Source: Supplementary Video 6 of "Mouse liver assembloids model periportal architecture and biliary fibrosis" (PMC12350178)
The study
The authors combine three adult mouse liver cell types, hepatocyte organoids, single cholangiocytes (bile duct cells) and portal mesenchymal cells, into 'assembloids' and examine their organisation and function. Components are mixed on a rocking platform or in AggreWell plates for about a day, then seeded in Matrigel and cultured in medium containing WNT3a and ROCK inhibitor.

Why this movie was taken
It is part of the basic description of assembloid formation, filmed from 2 days after seeding. Single panel, maximum-intensity projection from live light-sheet imaging, overlaid on brightfield. White: SPY620-DNA, a dye for nuclei. Green: PDGFRa-H2B-GFP, nuclei of mesenchymal cells. Magenta: membrane-tdTomato, cholangiocytes. Hepatocytes have no colour of their own. The caption does not state the cell ratio or any treatment. The printed clock runs from 48 to 146 h, about 1 h per distinct frame. Scale bar 100 µm.

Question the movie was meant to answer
What happens to the structure, and to the labelled cells in and around it, over the days after seeding?

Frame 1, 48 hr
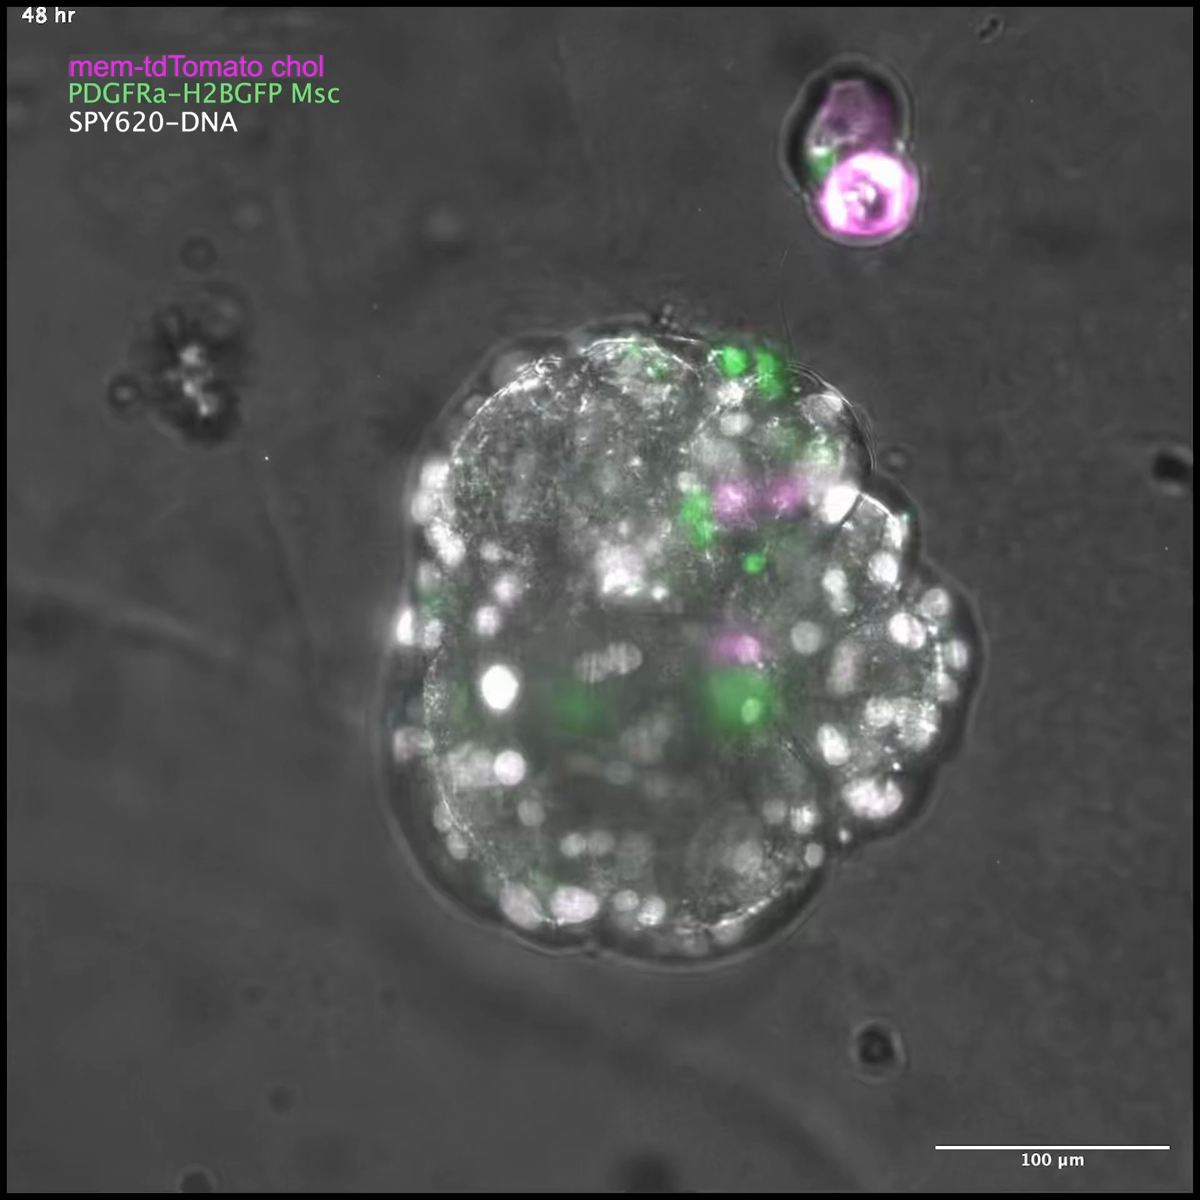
The hepatocytes form the bulk of this assembloid, a lobed, compact body about 250 µm across, whose unlabelled mass is marked mainly by SPY620-DNA nuclei. Its rounded lobes, separated by clefts, probably reflect organoids that joined or an organoid that was already budding. In the liver, hepatocytes secrete bile into canaliculi that drain into cholangiocyte-lined ducts, and portal mesenchyme lies around those ducts; secreted mesenchymal signals support cholangiocyte growth, while direct contact can stop it [PMC8577825]. The assembloid puts these partners back in contact. WNT3a should support growth, while ROCK inhibition lowers actomyosin contractility and helps dissociated cells survive.

At 48 h the partners are together. Cholangiocytes are sparse: membrane-tdTomato marks only a few small patches, towards one side of the hepatocyte mass. Several PDGFRa-H2B-GFP nuclei lie beside them or at the nearby margin, and a broad, blurred GFP glow about 30 µm wide next to the lower patch, with a fainter one further across, probably marks more mesenchyme at depth. That proximity resembles a portal arrangement, but a projection cannot show whether the cells touch or lie inside rather than on the surface. No labelled duct is evident.

About 50 µm away, a separate cholangiocyte cluster includes a strongly tdTomato-positive, ring-like body, possibly a small cyst, with a little GFP signal beside it. The movie will test whether these populations stay put, grow, reorganise or join the main structure.

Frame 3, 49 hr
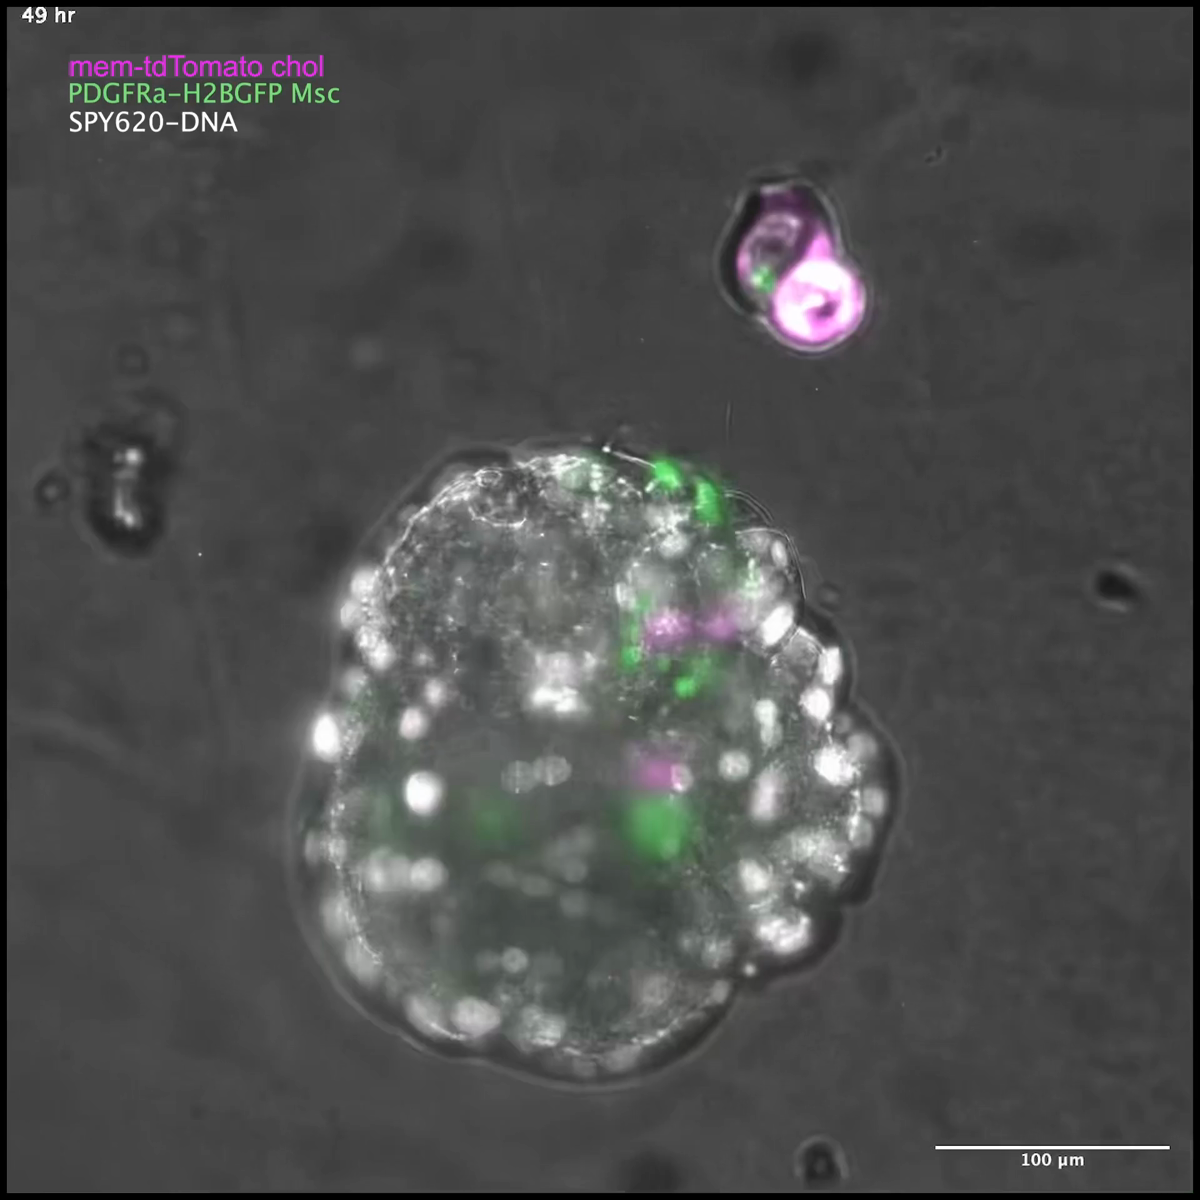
The assembloid keeps its architecture over this hour, with no clear growth or fusion. The hepatocyte mass, the satellite cluster and the surrounding debris all shift together, so this is mostly gel or stage movement rather than cell migration. Within the hepatocyte mass, the tdTomato-positive cholangiocyte patches and neighbouring PDGFRa-H2B-GFP nuclei keep nearly the same arrangement, suggesting that these cells are anchored there, at least on this timescale.

The mesenchymal cells may be making small local adjustments: two nuclei at the margin look more elongated and some near the cholangiocytes look rearranged. Such changes would fit cells spreading or crawling along neighbours, but a change of focus could produce them too.

The satellite cholangiocytes have not approached the main mass. Their brighter body shows a narrower dark centre and its partner more distinct tdTomato-marked membrane, which could reflect remodelling or rotation of a small cyst. One hour cannot separate these.

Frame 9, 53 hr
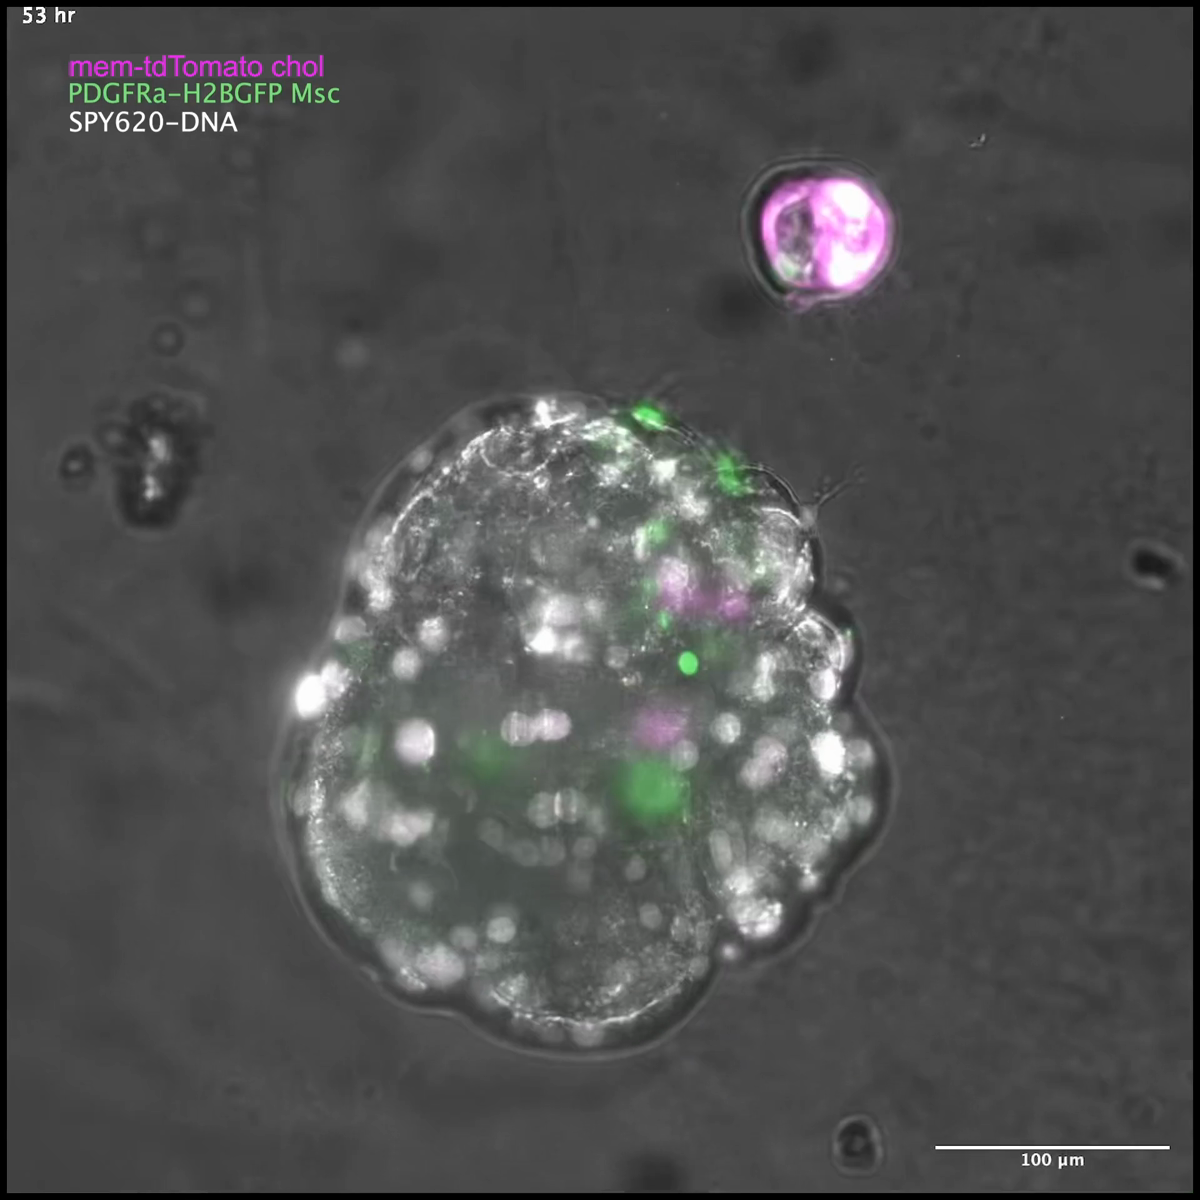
The satellite cluster compacts. Its two lobes press together within about two hours and then round into one body, with tdTomato-positive membrane coming to surround the weaker partner and its GFP signal. This looks like cholangiocytes spreading around a neighbour, probably driven by cell adhesion, since ROCK inhibition should limit strong contraction. Rotation may contribute, and the dark compartment is not clearly a lumen, so the cyst reading remains unproven. The cluster has not approached the main mass.

At the hepatocyte surface, the two marginal mesenchymal nuclei go from about 20 to 40 µm apart, mostly in the first hour, which favours crawling over a focus change. By 53 h, branched, tdTomato-negative protrusions reach from this margin into the gel. They are probably mesenchymal, but H2B-GFP labels only nuclei and cannot confirm it.

Deeper, one mesenchymal nucleus near the cholangiocyte patches becomes round and compact, possibly condensing before death or division. The embedded cholangiocytes barely rearrange.

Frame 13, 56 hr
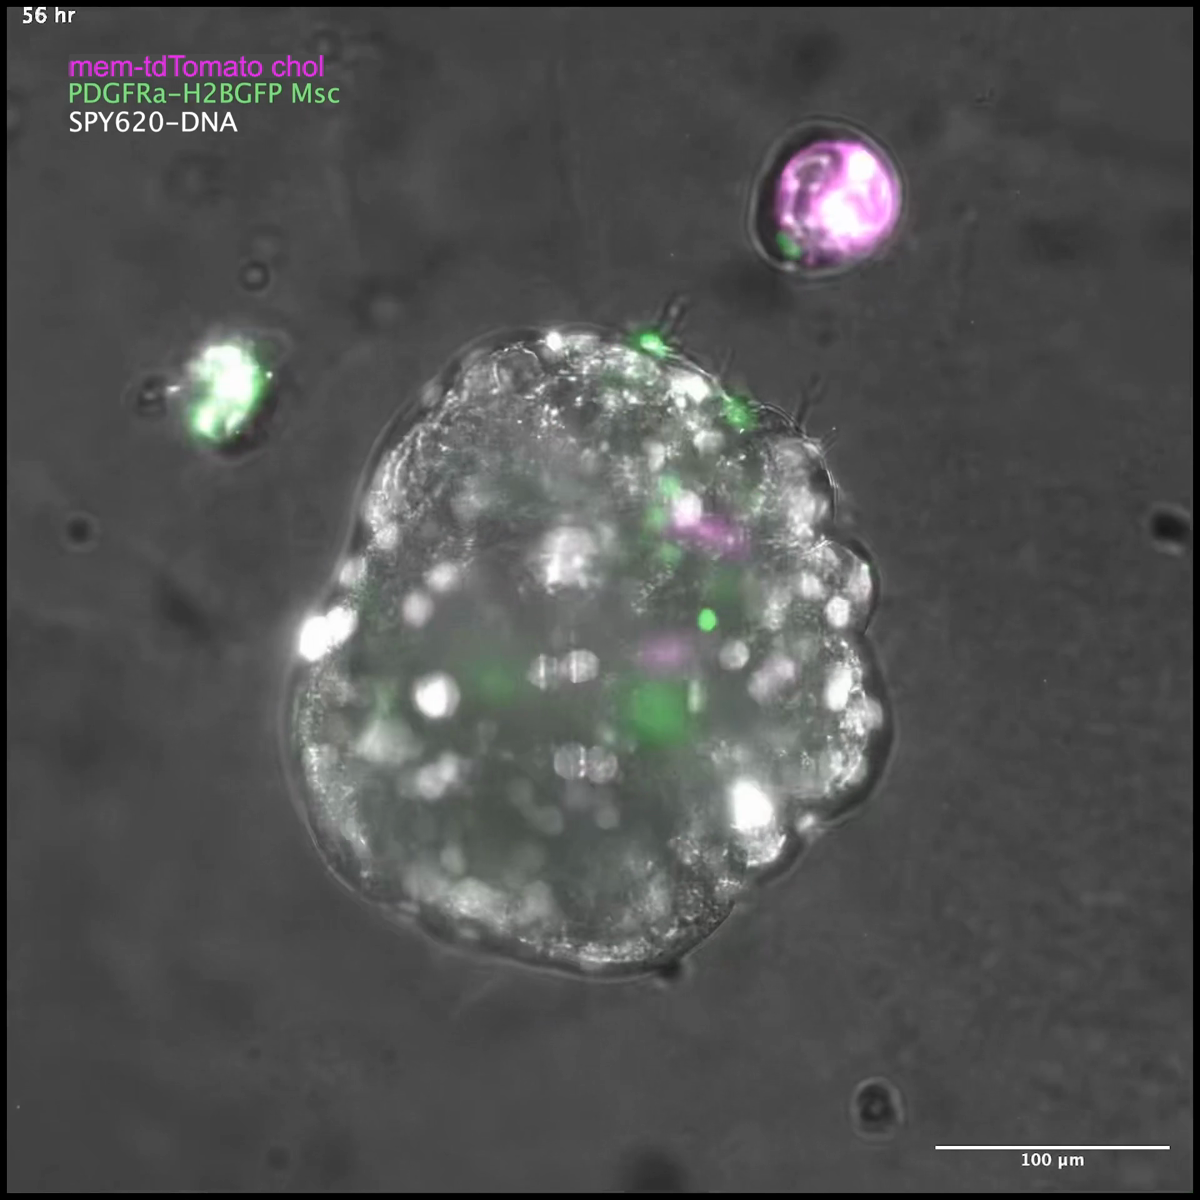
The mesenchyme at the hepatocyte surface extends more of its margin into the gel. Branched protrusions now stand beside both marginal PDGFRa-H2B-GFP nuclei, on the side facing the satellite cholangiocytes, which strengthens a mesenchymal origin. ROCK inhibition often promotes such long processes. The gap to the satellite narrows by roughly 10 µm, perhaps through pull on the matrix, though uneven gel drift could do the same.

A clump on the opposite side, earlier dismissed as debris, contains PDGFRa-H2B-GFP signal and moves roughly 20 µm closer to the assembloid. Its GFP and DNA signals rise together within about two hours, so it probably entered the imaged depth rather than switched on the reporter.

The satellite stays round, with a GFP-positive spot now distinct at its edge. The hepatocyte outline smooths as the lower clefts become shallower, consistent with compaction or slight rolling. The compact mesenchymal nucleus persists without dividing or fragmenting, which makes ordinary mitosis unlikely.

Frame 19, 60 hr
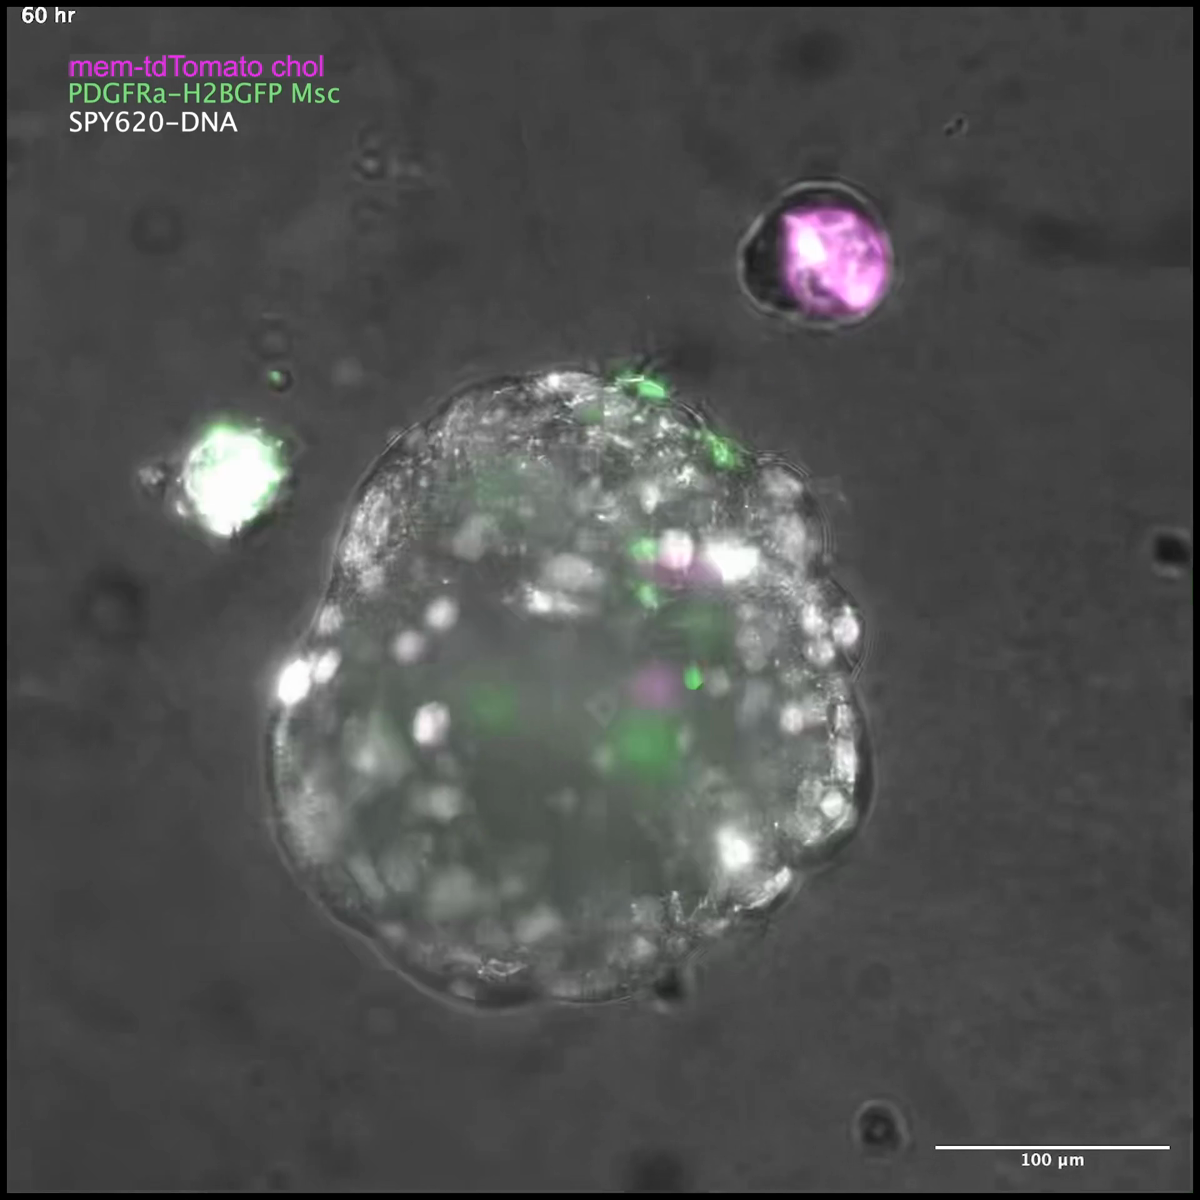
The mesenchymal clump closes on the assembloid, its gap to the hepatocyte surface shrinking from about 60 to 30 µm. Small particles in the gel beside it travel with it, which suggests the matrix is carrying it rather than cells crawling. Since the gel beyond the opposite side of the assembloid shifts far less, the matrix is deforming, perhaps pulled by mesenchyme, although passive settling is possible.

In the satellite, tdTomato-positive membrane withdraws to one side while the outline keeps its size, leaving a dark crescent. Fluid accumulating in a cyst, an unlabelled partner or rotation could explain this; its GFP spot is no longer visible. This weakens the earlier idea of cholangiocytes enclosing their neighbour.

The longest marginal protrusions shorten or leave focus. Inside, the compact mesenchymal nucleus turns oval and shifts roughly 10 µm relative to the lower cholangiocyte patch, still without fragmenting. A strong SPY620-DNA signal appears beside the upper patch by 59 h, possibly condensed chromatin or a cell entering the imaged depth. The hepatocyte mass does not measurably grow.

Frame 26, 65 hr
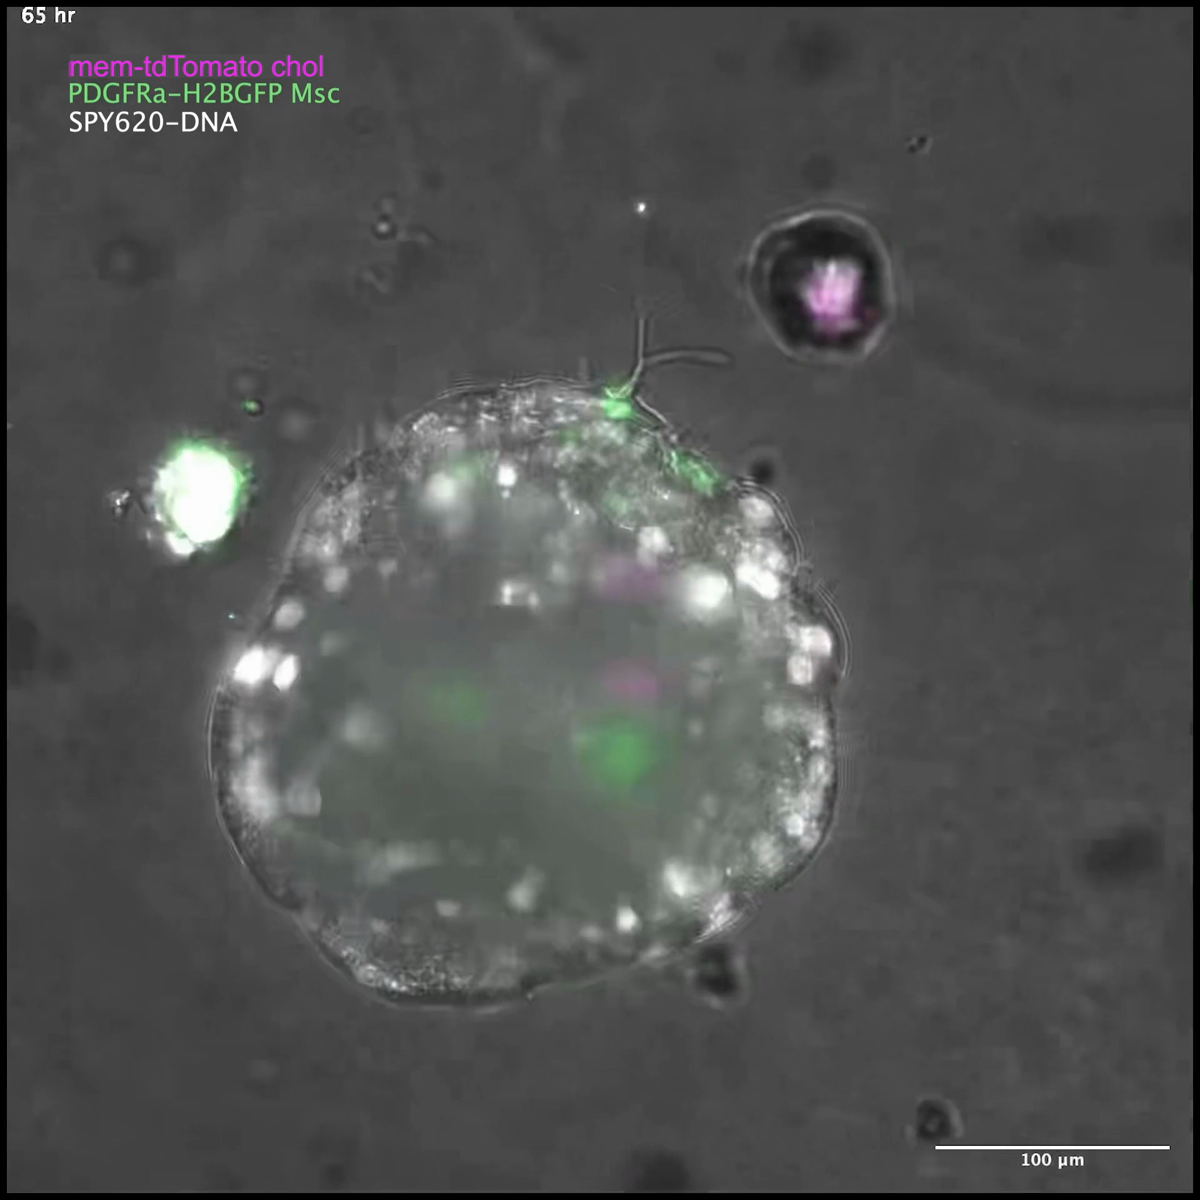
The mesenchyme now sends a long, branched process into the gel. It begins beside the upper marginal PDGFRa-H2B-GFP nucleus at about 62 h and lengthens through 65 h, with arms of roughly 30-40 µm. One arm runs toward the satellite cholangiocytes and ends about 20 µm short in projection, but the other points straight out, so this looks like exploration of the matrix rather than homing. The origin is now clearer: the process meets the surface at that nucleus. Such thin arborisation fits low ROCK activity, which weakens retraction. The nucleus itself stays at the hepatocyte surface, and the satellite does not approach.

Most internal changes probably reflect a shift in imaged depth. Central nuclei fade, including the compact mesenchymal one, leaving mainly peripheral nuclei. The satellite's tdTomato almost vanishes, its summed signal falling by more than 95% between 60 and 64 h and starting to return at 65 h, all inside an unchanged outline. Collapsing cells would concentrate their membrane rather than lose it, so the satellite most likely left the imaged depth, which also undercuts my earlier reading of membrane withdrawal. The mesenchymal clump's approach slows, its gap staying near 20-25 µm.

